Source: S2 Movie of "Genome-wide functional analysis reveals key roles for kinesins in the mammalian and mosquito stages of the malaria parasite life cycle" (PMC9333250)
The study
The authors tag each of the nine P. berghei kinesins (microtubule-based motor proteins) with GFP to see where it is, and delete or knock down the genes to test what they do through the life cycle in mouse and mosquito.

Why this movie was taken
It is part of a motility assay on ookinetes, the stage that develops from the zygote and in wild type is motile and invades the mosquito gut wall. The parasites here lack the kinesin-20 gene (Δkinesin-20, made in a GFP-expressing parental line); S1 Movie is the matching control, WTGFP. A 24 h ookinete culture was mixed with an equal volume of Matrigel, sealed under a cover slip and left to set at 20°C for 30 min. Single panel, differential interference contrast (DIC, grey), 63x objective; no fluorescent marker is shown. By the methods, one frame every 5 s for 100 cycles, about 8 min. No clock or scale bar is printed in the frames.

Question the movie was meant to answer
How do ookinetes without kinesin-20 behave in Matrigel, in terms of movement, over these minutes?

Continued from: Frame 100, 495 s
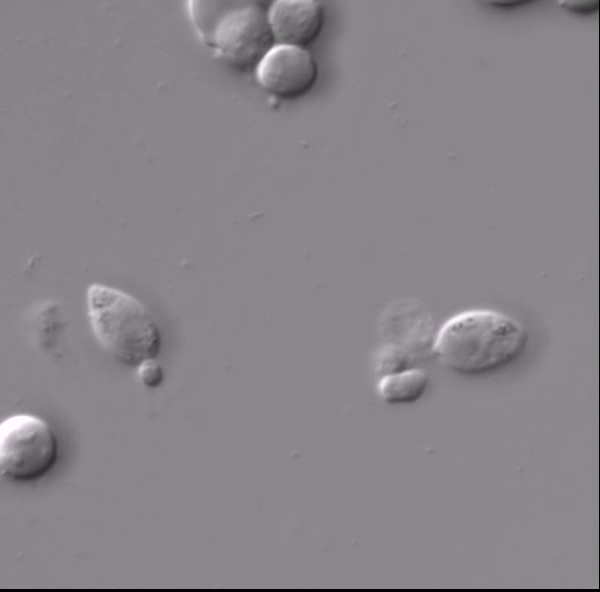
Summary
An ookinete glides when myosin A, anchored beneath its surface, drives actin and linked adhesins rearward, so a cell that grips the gel advances tip first. Both broad Δkinesin-20 ookinetes seem to keep this machinery working, but they turn it into little lasting travel. The cell with the larger trailing cluster covered roughly 9 µm by 130 s (about 6 µm blood cells as scale); drift, seen in a blood-cell cluster, contributed about 1 µm. It slowed by 160 s, then stalled, slipped and restarted, notably at 330-390 s and 485-495 s, with only about 1 µm more net gain. Meanwhile it rolled slowly one way: its rear pigment crossed the blurred far face by about 145 s and returned over the near face by 370 s, about one turn in six minutes. The first half turn carried most of the travel, the second almost none. The pointed cell tilted or rolled into view by 10 s and swung its tip to and fro, around a nearly fixed rear, at intervals until about 420 s. It advanced mainly at 455-465 s, then lost nearly half the gain. Both remained broad throughout. Weak adhesion, drag or shape could explain the poor progress; DIC cannot separate them.

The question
The movie answers partly. Ookinetes without kinesin-20 can move in Matrigel, but here movement is slow overall, intermittent and unequal between cells. The frames at 0, 50 and 130 s show one cell leaving its starting place at about 4 µm/min, while blood cells shift far less. Its similar positions at 130 and 495 s show how little it gained later; over the whole movie it averaged just over 1 µm/min net, against a reported wild-type average of 6.8 µm/min in Matrigel (PMC3402405). The pointed cell changes direction between 0, 50 and 330 s but ends near its start. In the control, S1, one slender, curved ookinete moves about four blood-cell widths in its first 100 frames, while the better mover here manages about 1.6 in 100. That suggests reduced travel, but S1 has 200 frames and no clock, so speeds cannot be compared directly. Few cells, drift and no printed scale prevent a population estimate; many tracked cells are needed.

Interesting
1. Both cells have a narrowed tip on a body about 9-10 µm long and 6 µm wide. The S1 ookinete is about as long but roughly half as wide, on the same blood-cell scale. Kinesin-20 may help shape the body after a tip forms, or development may be delayed. Ookinetes misshapen by loss of the pellicle protein IMC1h also glide slowly, about 3.0 against 6.8 µm/min (PMC3402405). Confidence is moderate. Test with longer cultures, gene complementation, and microtubule and pellicle imaging.

2. Rolling and tip swings continued when travel failed, especially at 225-330 s. Motor force may be poorly converted into forward traction. Rotation on the spot has also been described as a motility pattern of ookinetes in general (PMC4286792), so it need not be specific to this mutant. Confidence is moderate to high for turning, low for this cause. Test with 3D imaging of surface markers, traction measurements, and actin inhibition, which should stop active turning.

3. Both cells have rounded bodies at the rear, clear at 330 and 495 s. These could be leftover zygote material, shed membrane or host-cell remnants, and could add drag. Confidence is high that they accompany the cells, low about identity. Test parasite GFP, membrane and red-cell markers, then compare speeds with and without bodies.

